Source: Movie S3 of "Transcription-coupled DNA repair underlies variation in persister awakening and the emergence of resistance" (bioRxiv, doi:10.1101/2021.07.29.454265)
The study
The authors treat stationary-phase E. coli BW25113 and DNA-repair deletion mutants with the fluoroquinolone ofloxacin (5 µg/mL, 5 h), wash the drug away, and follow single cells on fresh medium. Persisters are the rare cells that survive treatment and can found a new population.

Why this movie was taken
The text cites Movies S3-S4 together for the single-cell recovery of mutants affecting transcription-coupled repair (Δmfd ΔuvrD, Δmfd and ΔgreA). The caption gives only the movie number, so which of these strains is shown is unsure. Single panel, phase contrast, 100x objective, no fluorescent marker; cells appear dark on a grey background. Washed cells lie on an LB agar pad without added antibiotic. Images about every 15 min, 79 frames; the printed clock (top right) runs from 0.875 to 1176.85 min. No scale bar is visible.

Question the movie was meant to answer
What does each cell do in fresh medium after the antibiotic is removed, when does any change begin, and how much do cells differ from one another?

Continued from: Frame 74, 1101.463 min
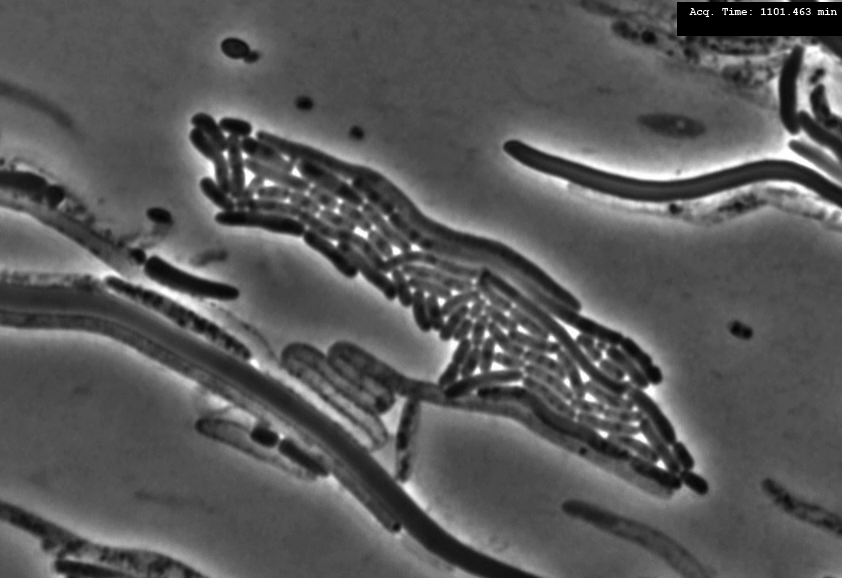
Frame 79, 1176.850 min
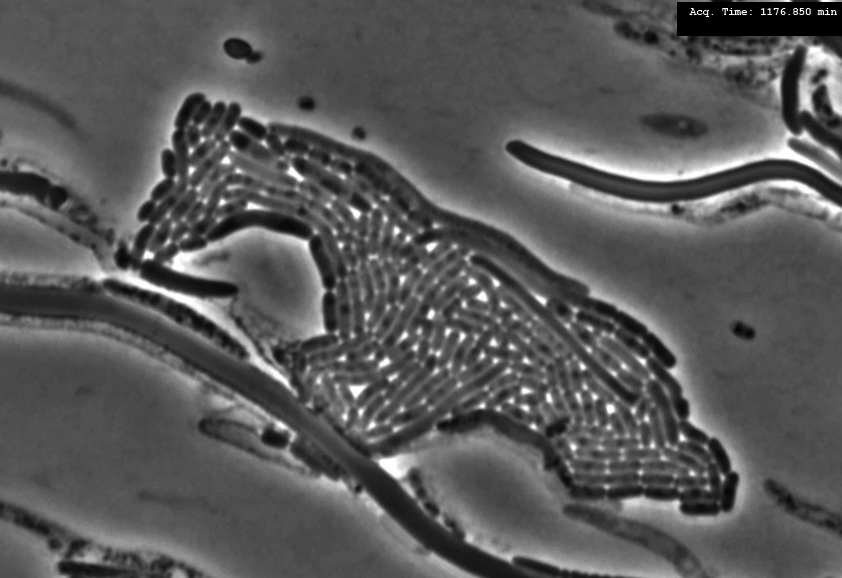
The second lineage has fully returned to population growth: its area grows by about three-quarters in 75 min, a doubling time near 90 min, as short, dense rods divide throughout the colony. It was founded by the long thin rod, which first divided at about 755-770 min, so this is a persister by the only test the movie offers. The doubling is about twice as fast as the founder's own lengthening just before it divided, but still looks slow for *E. coli* on LB, perhaps because of crowding or lingering damage.

Growth pressure makes rows buckle into patches of differing alignment and pushes the centre outward. It crushes the folded ghost between about 1131 and 1161 min, then presses against the large left-hand filament, which stays dense and undivided. A long rod within the colony also lacks a clear septum, so division remains uneven even among relatives. The central filament, which grew for most of the movie but never divided, has turned pale along the colony's flank, so it is probably losing its cytoplasm.

The short left-hand daughter, now touched by the colony, is still almost inert despite the same medium, and several small isolated cells have not grown. Fate was therefore probably set by each cell's damage and repair, though without a wild-type comparison in this field the mutation's contribution remains open.

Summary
Ofloxacin survivors must restore both biosynthesis and a divisible chromosome, and this movie separates the two. Starved rods waken slowly, with clear lengthening by about 75-120 min, then filament for hours without septa. This fits SOS activation with SulA blocking FtsZ, although no reporter tests it here; with an SOS reporter, wild-type ofloxacin persisters filamented and induced SOS before dividing [PMC6414640]. Growth then fails in many cells. Some burst within one 15-min interval (about 302-438 min), while others stall, pale and leak over hours. Division first appears in a left-hand filament at 664-679 min, but that lineage fails in view: its short daughter stays nearly inert and its long sister folds and becomes a ghost. The lasting recovery comes from the long thin rod, the longest at the start and the slowest of the growing isolated rods for six hours. It then accelerates, divides at about 755-770 min, and its products cut up their stored length, reaching about seven cells by 920 min, roughly twenty by 996 min and a packed microcolony by 1177 min. Envelope growth and septation therefore restart separately, and lasting recovery probably also requires each daughter to inherit an intact chromosome. Meanwhile other filaments become ghosts, one large filament remains dense but undivided, and several small cells never grow.

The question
The movie answers this clearly for individual fates, but only partly for the mutant. Most cells elongate first (0.9 and 317 min frames), with a lag of roughly one to two hours. They then diverge: some never grow, some grow and stall, some lyse (317 and 604 min), some filament without dividing, and one lineage recovers fully (920 and 1177 min). Its first division comes about 12.6 h after the movie begins, roughly 11 h after clear elongation. Even sisters differ. In the paper's Movies S1 and S2, probably the parent strain, founders begin dividing at about 350-385 min, and in the other mutant movie, S4, at about 500 min, so recovery here is late. But one field per movie, an uncertain strain, and cells entering and leaving prevent a survival rate or any firm claim about transcription-coupled repair.

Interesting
1. The founder was the longest starting rod and lengthened only about 65% in its first 390 min, while other growing isolated rods nearly tripled or more, then stalled, died or never divided. A longer starved cell may hold two chromosomes, which favours fluoroquinolone persistence through homologous recombination [PMC11077951], and slow regrowth may buy repair time, as transient growth inhibition does in populations [PMC13592689]. The pattern is certain, but from one cell; count chromosomes at time zero and relate early growth rate to fate in many cells.

2. The left-hand filament's short daughter stays dense but gains only about 10% in seven hours, and the second lineage's first short sister resumes growth after a delay. Asymmetric division may partition usable and damaged chromosomes unequally. The fates are clear, the cause a guess; track nucleoids, double-strand-break foci and an SOS reporter through division.

3. The hooked filament pales by 589 min, looks dense again by 619 min, then breaks apart later. Its cytoplasm may have shrunk and re-expanded after a resealed leak. Confidence is moderate for the reversal, low for resealing; image every minute with propidium iodide, a membrane-potential dye and cytoplasmic GFP.

4. The large left-hand filament ends much wider than the starting rods and the colony's cells, still dense and undivided. Biosynthesis may outpace rod-width control or chromosome replication. The widening is fairly certain, its cause speculative; MreB and DNA labels plus a *sulA* deletion would test it.

